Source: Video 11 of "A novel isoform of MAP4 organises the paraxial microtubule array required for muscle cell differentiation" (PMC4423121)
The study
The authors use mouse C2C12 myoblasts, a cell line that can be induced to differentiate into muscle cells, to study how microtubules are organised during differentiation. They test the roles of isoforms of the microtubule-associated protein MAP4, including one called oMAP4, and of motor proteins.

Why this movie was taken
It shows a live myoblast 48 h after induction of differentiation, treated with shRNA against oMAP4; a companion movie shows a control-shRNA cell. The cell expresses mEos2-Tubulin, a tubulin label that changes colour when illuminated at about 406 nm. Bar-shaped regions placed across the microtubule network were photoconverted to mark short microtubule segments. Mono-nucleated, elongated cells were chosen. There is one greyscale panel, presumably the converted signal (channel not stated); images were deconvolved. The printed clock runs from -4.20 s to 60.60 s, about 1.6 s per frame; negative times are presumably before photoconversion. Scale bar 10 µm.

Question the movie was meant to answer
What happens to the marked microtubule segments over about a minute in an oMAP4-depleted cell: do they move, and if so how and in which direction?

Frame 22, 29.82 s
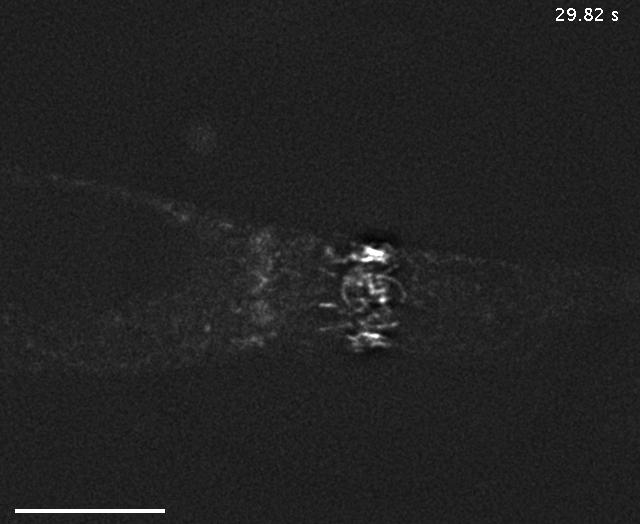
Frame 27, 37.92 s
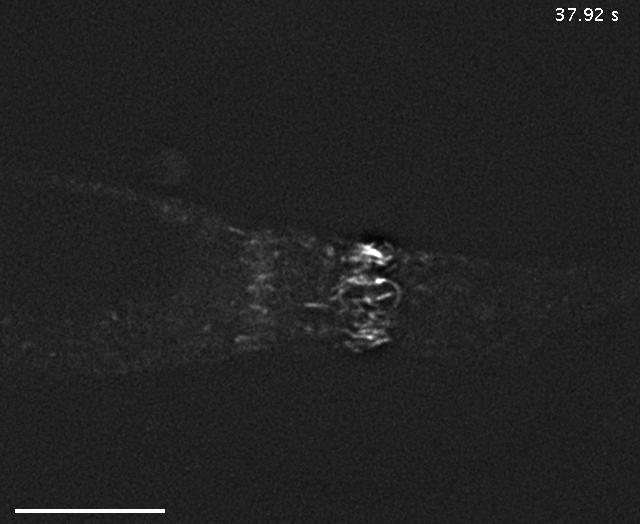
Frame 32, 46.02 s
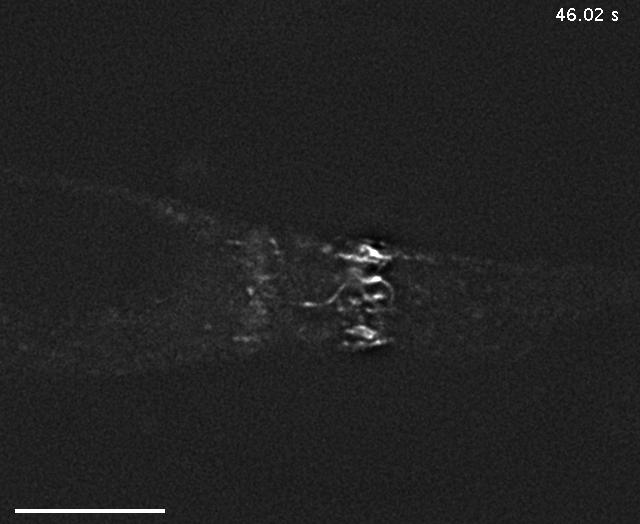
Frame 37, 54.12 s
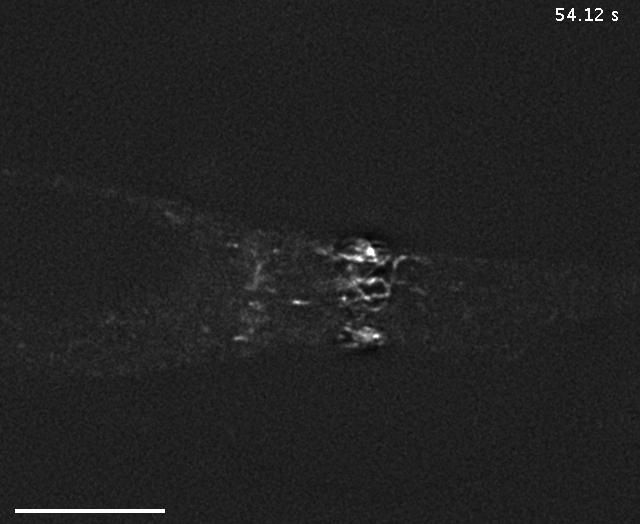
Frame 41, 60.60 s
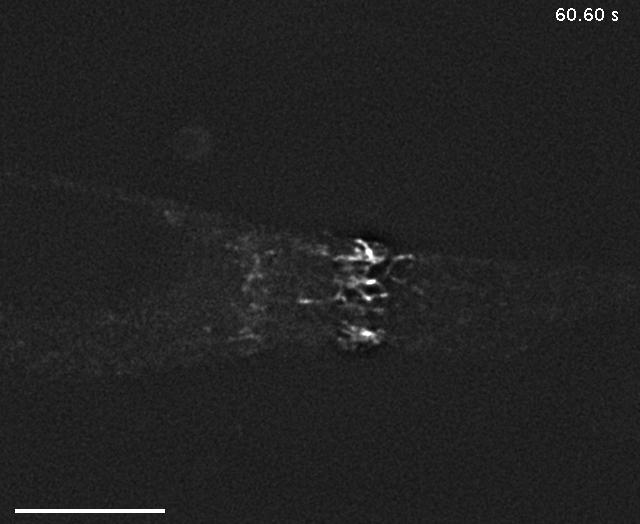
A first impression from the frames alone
Arc collapse, loss of the S-shaped link, nucleusward advance and tipward hook cluster within a few seconds. Seen: at frame 32 the S-curve and arc are present. By frame 34 the link has faded and the arc has become an oblique strand. By frame 35 the nucleusward segment has advanced and a hook stands outside the tipward edge. Inference: the clustering could be one mechanical release, in which stored curvature straightens and expels filament ends both ways, or an antiparallel pair slides apart. That would make stored bending energy, as well as direct motor stepping, a source of apparent sliding. One coincidence in one cell may be chance or a focus change.

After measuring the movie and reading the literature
Microtubule arc vanishes as nearby pieces slide
In one muscle precursor cell lacking oMAP4, a curved microtubule broke up, a sliding piece moved on one side and a hook appeared on the other within about five seconds, but this happened once and does not show that a single spring-like release caused it.

What cannot be tested comes first. There is one oMAP4-depleted photoconversion movie, one cluster of events, and no way to trace a filament through the bright band, see depth or block motors in this cell.

In it, a bar of marked microtubules loosens over a minute: a curved filament bulges toward the cell tip, a short piece slides toward the nucleus, and late on a hook emerges at the tip side. The first reader noticed that the arc's collapse, fading of an S-shaped link, the segment's advance and the hook cluster at frames 32-39, and asked whether one elastic release caused them.

The cluster is real. The arc's lower limb is gone at frame 34 and the hook is outside the band at frame 35. The field drifts toward the nucleus, but with any drift correction the segment stalls over 28-32, moves 0.6-0.7 µm over 32-35, stalls again, then moves back. Sharpness and brightness do not jump.

A single two-sided release is not supported, though not excluded. Of two sustained advances, one was followed by a lasting hook. Of two hook growth steps, one came with advance and the other, at frame 39, with retreat. The link fades at 28-29 and returns. The arc had been shrinking for about 20 s and a loop is back at 36-38. A shift test finds no sustained coupling, and does find a planted one in 95.5% of runs, but it cannot rule out a one-off event. Against my reading, a brief tipward spot appears at frame 25, in the first advance, and an earlier smoothed test gave a segment-hook trend of p 0.07. A one-sided release remains open: strand and hook lie end to end, implying about 0.8 µm/s, which is also within the sliding range reported for depleted cells.

Looping is clear in undifferentiated Video 2, one of five other movies; excursions are small in control Video 10 and Video 3 is near static. No coupled event was noticed in any of the five, by eye.

The source paper shows this cell in Figure 4A, arrowing arc, segment and hook, reports more sliding and looping, and models motors acting on a curved microtubule without oMAP4. It does not discuss this timing in what I read. Bends that load against a pinning point and relax on release are known in epithelial cells (PMC4790857).

Verdict: a true single coincidence, most likely separate sliding and looping already scored by the authors; cause untested.

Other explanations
(1) Release of a pinned bend on the tip side only, arc becoming strand then hook (about 18%). For: end-to-end strand and hook in consecutive frames; pinning and release known elsewhere. Against: a loop is back at 36-38 and the hook is curved, not straightened; arc loss does not track hook growth (r=-0.18, p 0.71). (2) One release expelling ends on BOTH sides, as proposed (about 6%). For: timing at 33-35. Against: 1 of 2 bouts only, reversible link, segment retreat while the hook grows, no traced contour. Textbook bending rigidity suggests free recoil in under one frame, against three frames of near-constant motion here (inferred estimate, not measured; crosslinks could slow it). (3) Antiparallel pair sliding apart (about 5%). Against: no sustained opposed motion; polarity unknown. (4) Filaments moving in z or deconvolution halo as the whole account (about 6%). Against a global shift: flat sharpness and intensity; single-filament z-motion untestable and likely part of the link's flicker.

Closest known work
PMC4790857 (opened, passages read; Kent 2016): in LLC-PK1 cells dynein pushes segments toward transient pinning points and release lets bends relax, with axial movement beside the bend. Same: bend loss tied to axial displacement over seconds to tens of seconds. Differs: single traceable microtubules with fiduciary marks, epithelial cells, usually one side moving. PMC4423121 (source, opened): same cell and events, no coupling analysed. Left as new: only the timing of one cluster in one cell, with cause unproven. PMC13159159 and PMC9730755 (listings only, checks, not opened): kinesin-driven buckling and bending in vitro.

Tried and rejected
Global focus jump and duplicated frames. Drift as cause of the advance: about 1 px over frames 32-35 against about 11 px; drift estimates disagree (cell-left region 6.7 px, left bar 9.3 px by frame 36) but segment speeds are unchanged. Region frame-difference z-scores: no outlier in link, arc or segment at 33-35 (largest 1.1); top patch 2.5 at 34-35, equal to 30-31; region correlations there not used (bleaching). First coupling test mixed raw and cell-frame boxes, so it was repeated. Small-dot registration failed.

